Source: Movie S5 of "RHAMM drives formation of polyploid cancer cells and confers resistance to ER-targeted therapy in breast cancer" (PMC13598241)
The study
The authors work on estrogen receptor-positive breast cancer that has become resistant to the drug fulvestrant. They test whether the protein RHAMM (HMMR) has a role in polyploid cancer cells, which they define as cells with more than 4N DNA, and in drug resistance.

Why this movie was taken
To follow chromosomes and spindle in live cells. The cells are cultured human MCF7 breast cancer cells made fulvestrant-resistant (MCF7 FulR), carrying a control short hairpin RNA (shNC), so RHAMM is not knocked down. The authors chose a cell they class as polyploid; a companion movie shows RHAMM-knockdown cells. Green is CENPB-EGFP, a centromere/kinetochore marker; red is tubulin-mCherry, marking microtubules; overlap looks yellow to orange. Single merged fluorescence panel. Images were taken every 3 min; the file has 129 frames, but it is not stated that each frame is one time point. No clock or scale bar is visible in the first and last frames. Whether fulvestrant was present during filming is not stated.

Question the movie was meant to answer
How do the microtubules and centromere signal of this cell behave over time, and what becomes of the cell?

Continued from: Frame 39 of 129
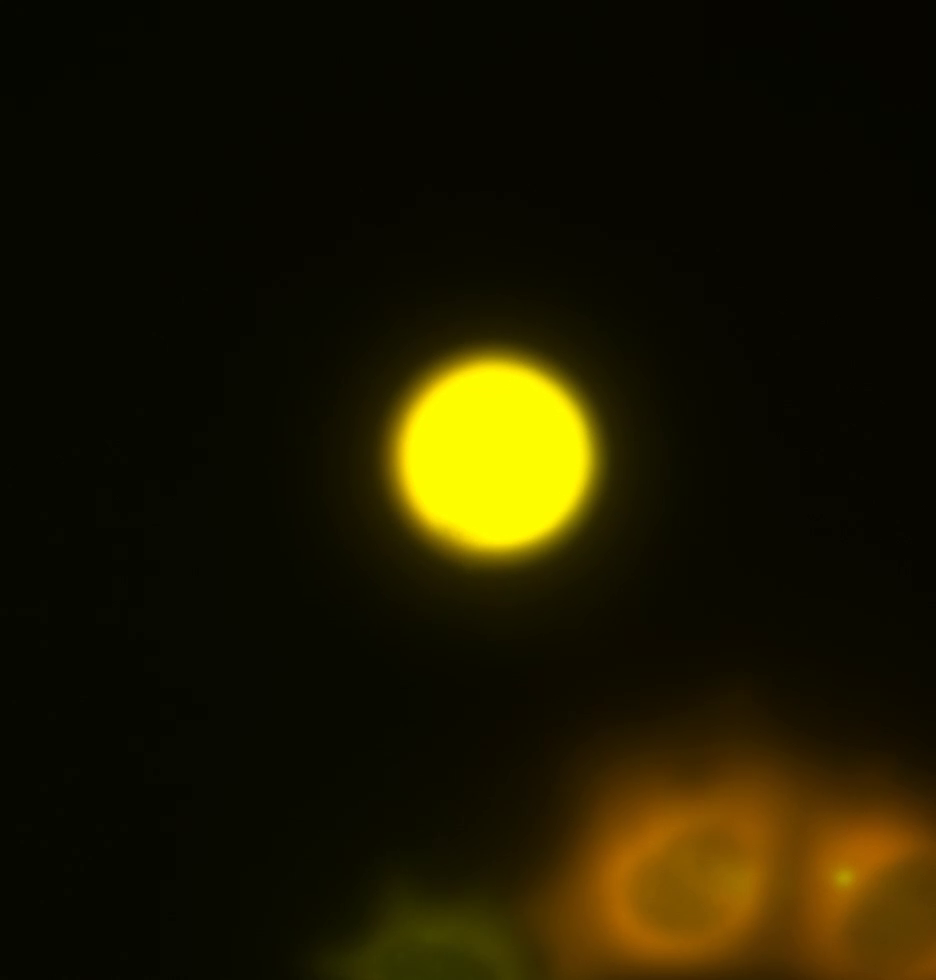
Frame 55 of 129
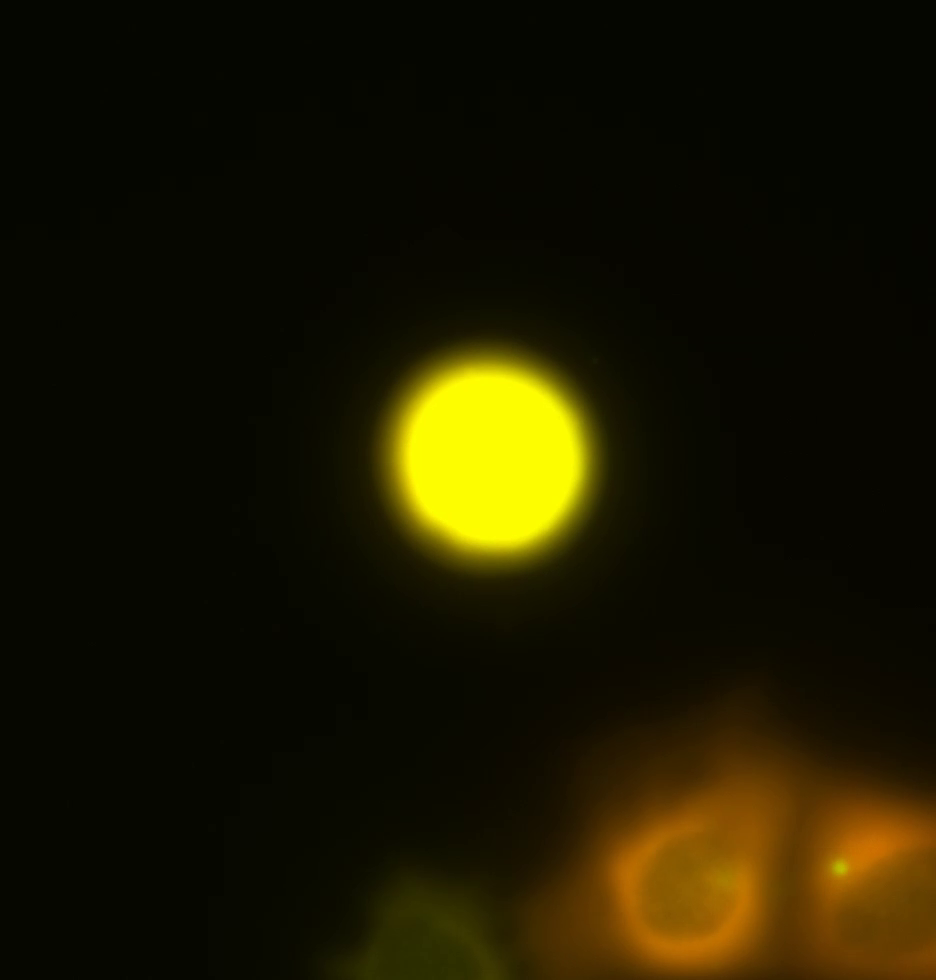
The cell stays rounded and undivided, but its surface is no longer completely quiet. A bump carrying both reporters appears on the flank away from the neighbours at frame 44, a softer bulge on the side facing them at 47, and a small one on a third flank at 52; each is gone by the next frame. Small blebs would look like this: pressure pushes membrane off the cortex, then actomyosin reassembles and pulls it back, often within a minute or two in other cells. Passing debris is possible for any one of them, but three at different sites make it less likely.

My earlier argument from the absence of blebs therefore weakens. Still, brief, isolated blebs fit a pressurised mitotic or detached cell as well as early apoptosis, and there is no sustained blebbing or fragmentation.

If frames are 3 min apart, rounding has lasted about 100 min. Mitosis remains plausible, but no furrow forms and saturation hides any spindle. A neighbour's bright CENPB-EGFP focus sits outside its nucleus, supporting reporter aggregation in these cells.

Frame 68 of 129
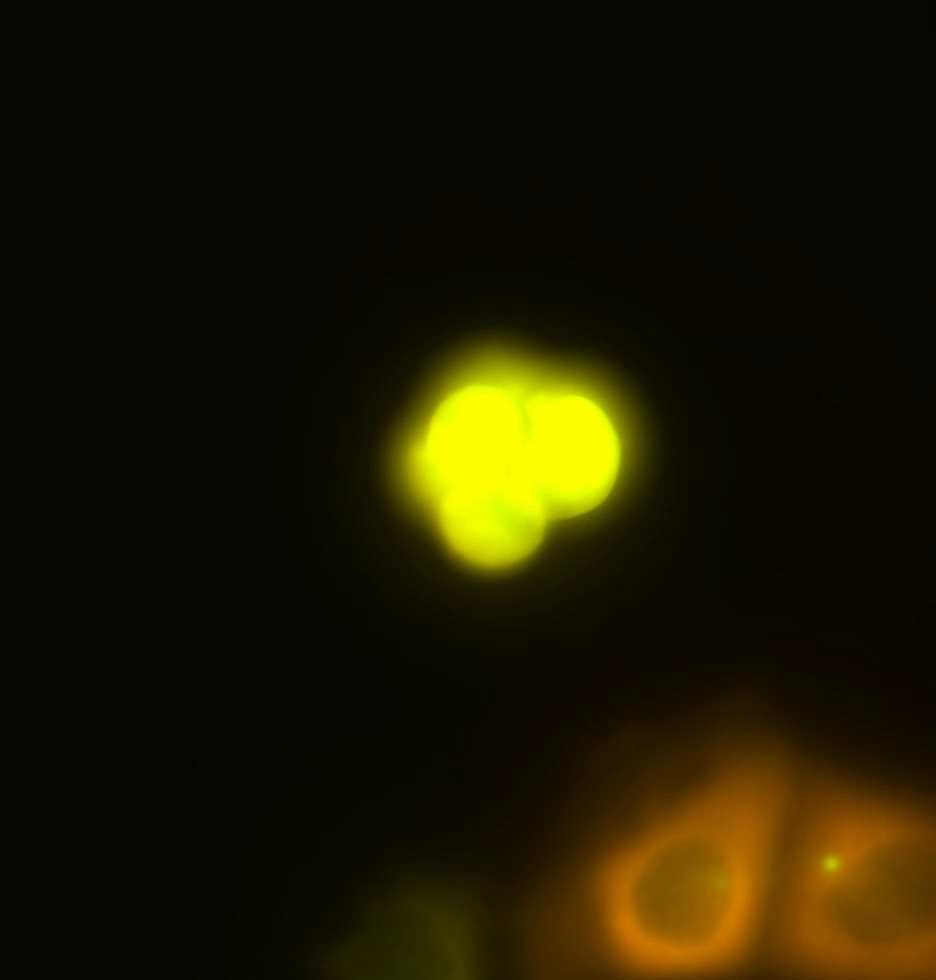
The cell breaks its long rounded hold and cleaves into at least three lobes, most likely multipolar cytokinesis. It is still nearly spherical at frame 64, with only slight corners. At 65 a large, soft bulge and a fringe of small protrusions burst out in a single step, at 66 the cell is deeply notched, and by 68 smooth, rounded lobes have resolved. Actomyosin furrows forming between three or more spindle poles would pinch it this way. Blebbing fits mitotic exit too: a dividing knockdown cell in the companion movie also blebs at its poles just after anaphase. Softer signal behind the three lobes, on two sides, may be one or two more lobes out of focus.

Apoptosis can also fragment a cell abruptly, but the quick return to a few large, smooth lobes favours division. This strengthens mitosis over simple detachment and supports nuclear envelope breakdown around frame 25. At 3 min per frame, rounding lasted about two hours. That need not mean a delay caused by polyploidy, because the bipolar cell in the companion movie stays round for a similar number of frames before anaphase.

Poles and chromosome segregation remain hidden by saturation; a darker streak in the lower lobe could be chromatin or a fold. The lobes still touch, so these furrows could yet regress.

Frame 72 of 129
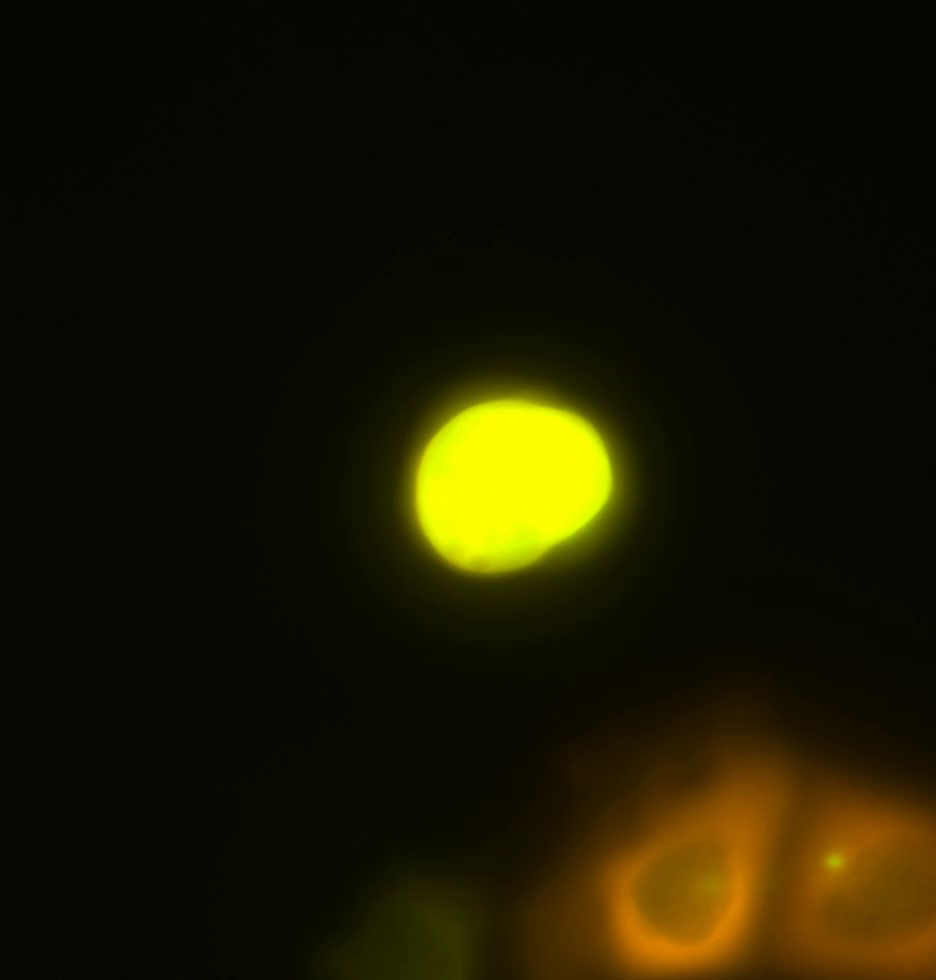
The cell's lobes draw back together, either because the furrows are regressing or because newly separated daughters are packing against each other. They merge most quickly by frame 70: the cleft between the upper two fills, the lower lobe broadens into them, and the soft lobes behind pull in, so the footprint shrinks by about a sixth. By 72 they share one smooth outline, with only a shallow notch on the flank facing the neighbours. At 3 min per frame, this took about 12 min. In other cells, furrows reopen when the contractile ring loses anchorage or central-spindle microtubules cannot stabilise it, often where several furrows compete or chromatin lies in the way.

Failure would return all the chromosomes to one multinucleated cell, maintaining or raising its ploidy. The reporters do not mark membrane, and saturation would hide borders between daughters, so a smooth shared outline cannot decide this. Another polyploid control cell, in a companion movie, likewise cleaves into a cluster of lobes, settles into one spread mass and only later resolves into separate daughters. Transient cortical contractions during mitotic exit, without true cleavage, are also possible. Recovery of a smooth outline argues further against apoptotic fragmentation.

A tubulin-poor patch persists near the lower edge, with a small dark body beside it from frame 69; these could be chromatin, a reforming nucleus or a vacuole.

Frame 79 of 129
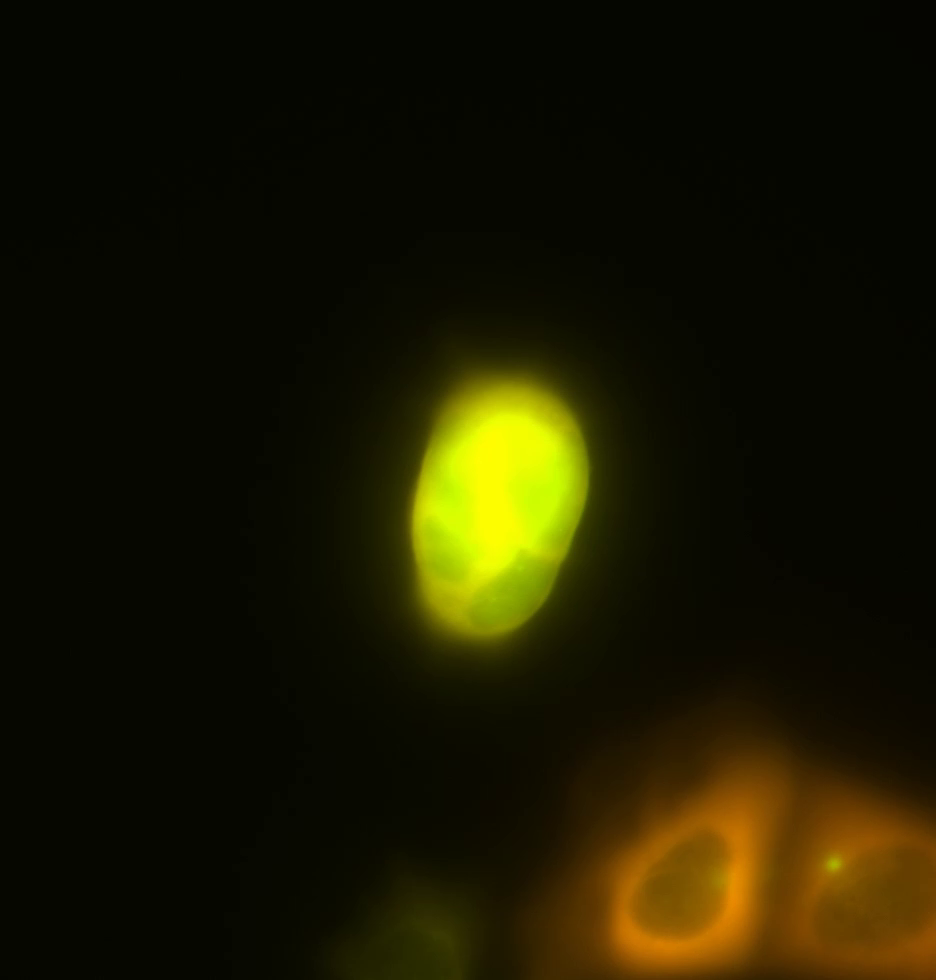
The cell mass flattens and respreads with several nuclei, as expected after mitotic exit. It lengthens by roughly a third, fastest after frame 75 and along a new axis nearly at right angles to the old one, and both reporters fall below saturation at its ends, as expected when a tall cell flattens. A sharply bounded, tubulin-poor compartment emerges near the lower end, and a smaller one on the opposite flank. Two larger regions above look relatively tubulin-poor too, so there may be four. Faint CENPB-EGFP specks in the lower compartment fit centromeres inside a nucleus.

If mitosis occurred, nuclear envelopes have probably re-formed and now exclude tubulin. About 30 min after furrowing, at 3 min per frame, that timing is reasonable. The bright band between compartments is probably compressed, microtubule-rich cytoplasm rather than a resolved spindle.

The nuclei share one outline, which fits failed cytokinesis but would also fit daughters pressed together, and a thin seam reaching one flank could be a border between them. The cell also began with about four compartments, so rounding and respreading without nuclear breakdown remains possible, though the deep lobing argues against it.

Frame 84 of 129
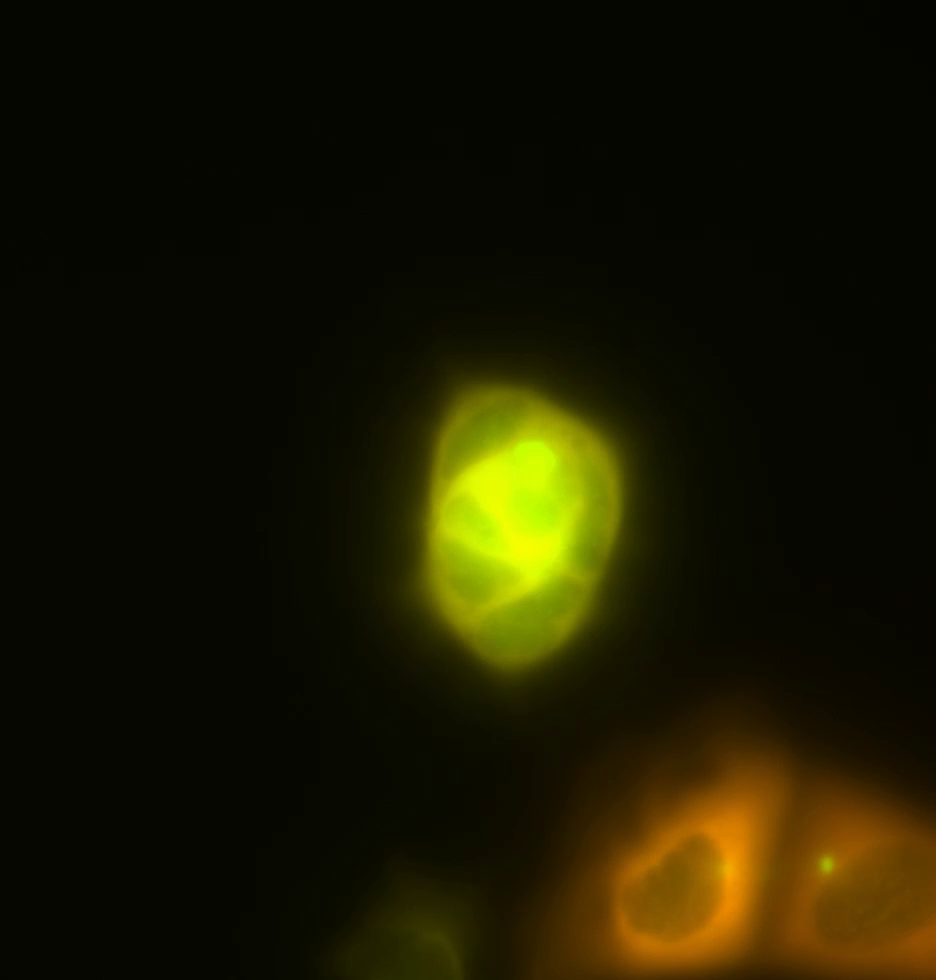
The cell keeps flattening, revealing about six tubulin-poor compartments around a dense core, more than the four or so it began with. One emerges at the upper end from frame 81, one sharpens along the flank opposite the pair on the outer side, and another, fainter, lies within the core. If these are nuclei, a multipolar anaphase probably scattered chromosomes into several groups, each of which rebuilt its own envelope. That strengthens mitosis over simple rounding, although overlap could have hidden nuclei at the start, and some could be lobes or vacuoles. Whether the nuclei share one cytoplasm, as failed cytokinesis would leave them, cannot be read without a membrane marker.

Tubulin-mCherry forms bands between compartments that meet in the core; interphase microtubules may be regrowing from clustered centrosomes there, but squeezed cytoplasm would look similar. A compact CENPB-EGFP clump reappears beside the core at frames 83 to 84, suggesting that the aggregate survived rounding. The seam reaching the flank above the lower compartment persists, so a daughter-cell border is still not excluded.

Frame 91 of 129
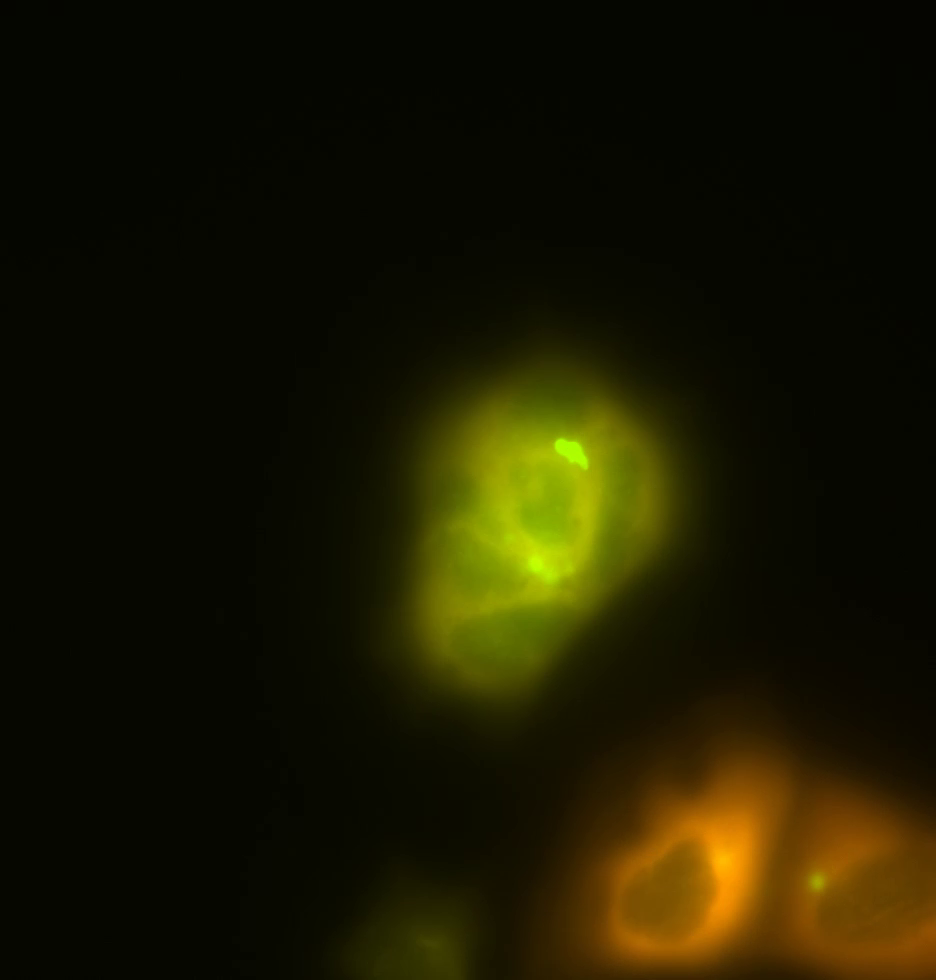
The cell keeps respreading as a multinucleated mass. Its footprint grows by roughly a third, its edges soften and both reporters dim steadily. Their summed signal over the whole cell falls by only about a twentieth, so thinning cytoplasm explains the dimming better than bleaching.

Thinning resolves the dense core into a tubulin-poor compartment ringed by cytoplasm, probably another nucleus that was buried under or between the rest. No aster is resolved there, which weakens my suggestion of microtubules regrowing from centrosomes in the core; squeezed cytoplasm accounts for most of that brightness. About six compartments remain, but a neighbour's nucleus briefly shows a fold at frames 85 to 87, so some could be lobes.

The CENPB-EGFP clump sharpens into an elongated body outside the central compartment, and from frame 89 smaller foci appear at its opposite end. One clump plus smaller foci echoes the starting pattern, again favouring aggregates that persisted through rounding.

The seam above the lower compartment fades toward the flank and no gap opens. That fits failed cytokinesis, but closely pressed daughters would look much the same at this stage.

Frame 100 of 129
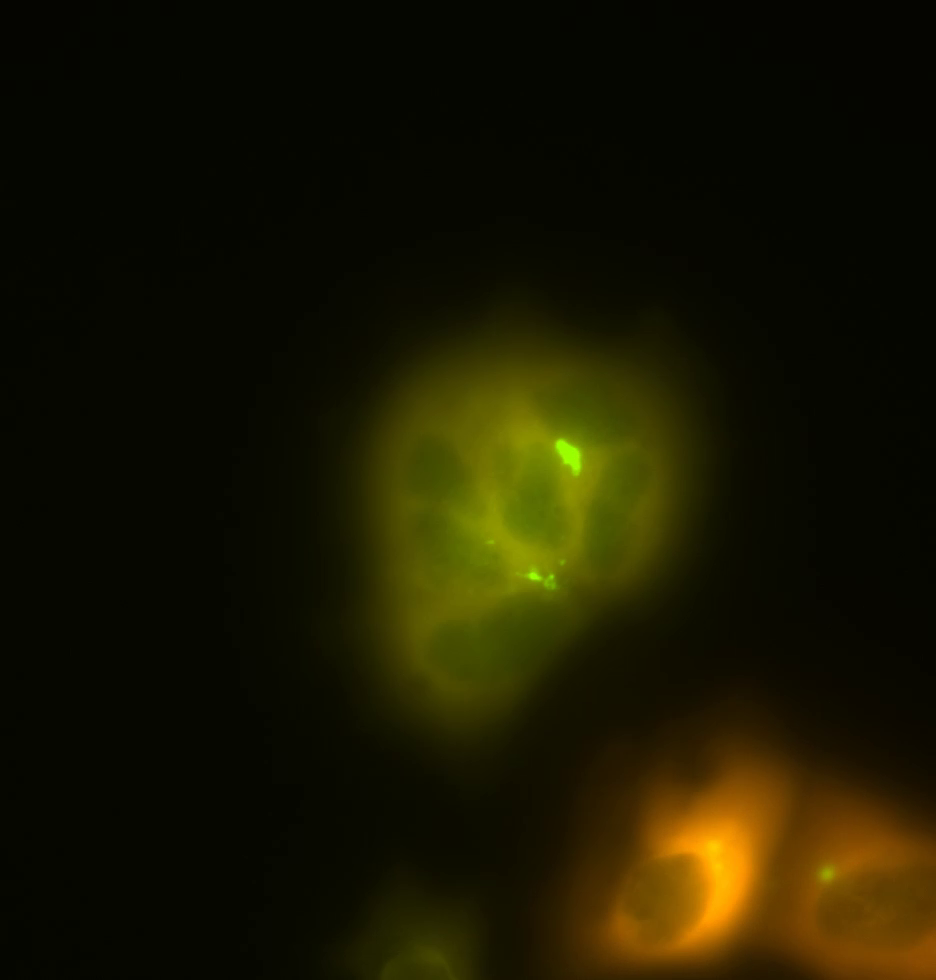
The cell settles back toward interphase as one flattened sheet with several nuclei. It spreads by roughly a fifth or more in both length and width, at its two ends and on the side away from the neighbouring cells, and both reporters keep dimming as its cytoplasm thins. The seam above the lower compartment gives way to continuous cytoplasm along the outer flank. No daughter-cell border is visible there, which fits failed cytokinesis, though a border between overlapping daughters need not show in these reporters.

About six tubulin-poor compartments gain clearer edges, including one on the outer flank that was faint at frame 91. They are probably nuclei that were stacked and are now spreading into one plane. A small body beside the central one could be a micronucleus, and notches in the lower and inner-flank compartments suggest lobes, so the true count is uncertain.

The smaller CENPB-EGFP foci resolve into a few granules between compartments, while the large clump persists and turns slightly. Their position outside nuclei still favours aggregates, so they cannot report chromosome segregation. No spindle or aster is resolved.

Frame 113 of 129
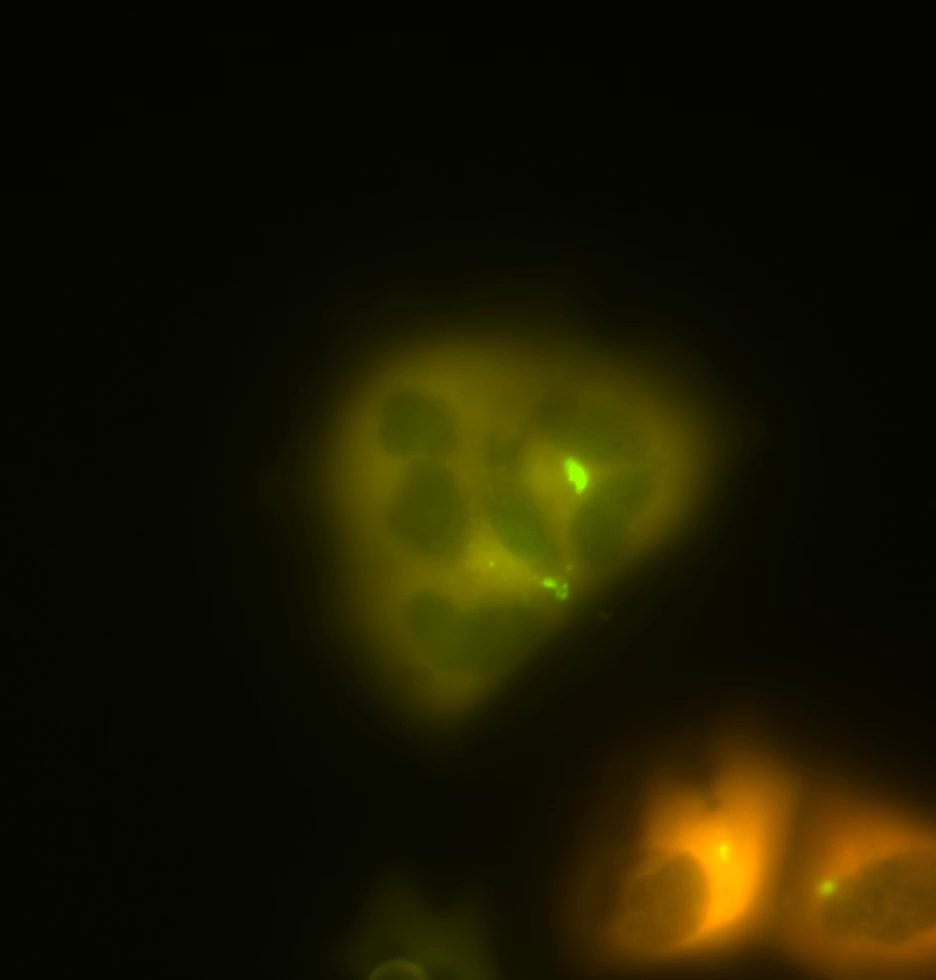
The cell keeps spreading as a multinucleated sheet and has begun to rebuild a flat, adherent shape. It widens by roughly a fifth with little change in length, pushing out on two opposite sides. Its edge facing the neighbours pulls into a straight line between corners, probably cortical tension held by new adhesions.

The nuclei redistribute as the cytoplasm flattens. The two on the outer flank move away from the central one, and the lower of them changes from a faint, elongated profile to a compact, sharp one by frame 111. It has probably rotated or settled into focus, though relaxation of its envelope would look similar. The central compartment narrows, and the small body above it becomes more distinct, which fits a micronucleus or a lobe.

Brighter cytoplasm persists between the nuclei in both reporters, so thickness explains it better than an aster. The CENPB-EGFP clump and granules remain outside the nuclei. No cleft opens as the cell widens, so there is still no direct sign of separate daughters, although daughters that adhere and overlap could spread together like this.

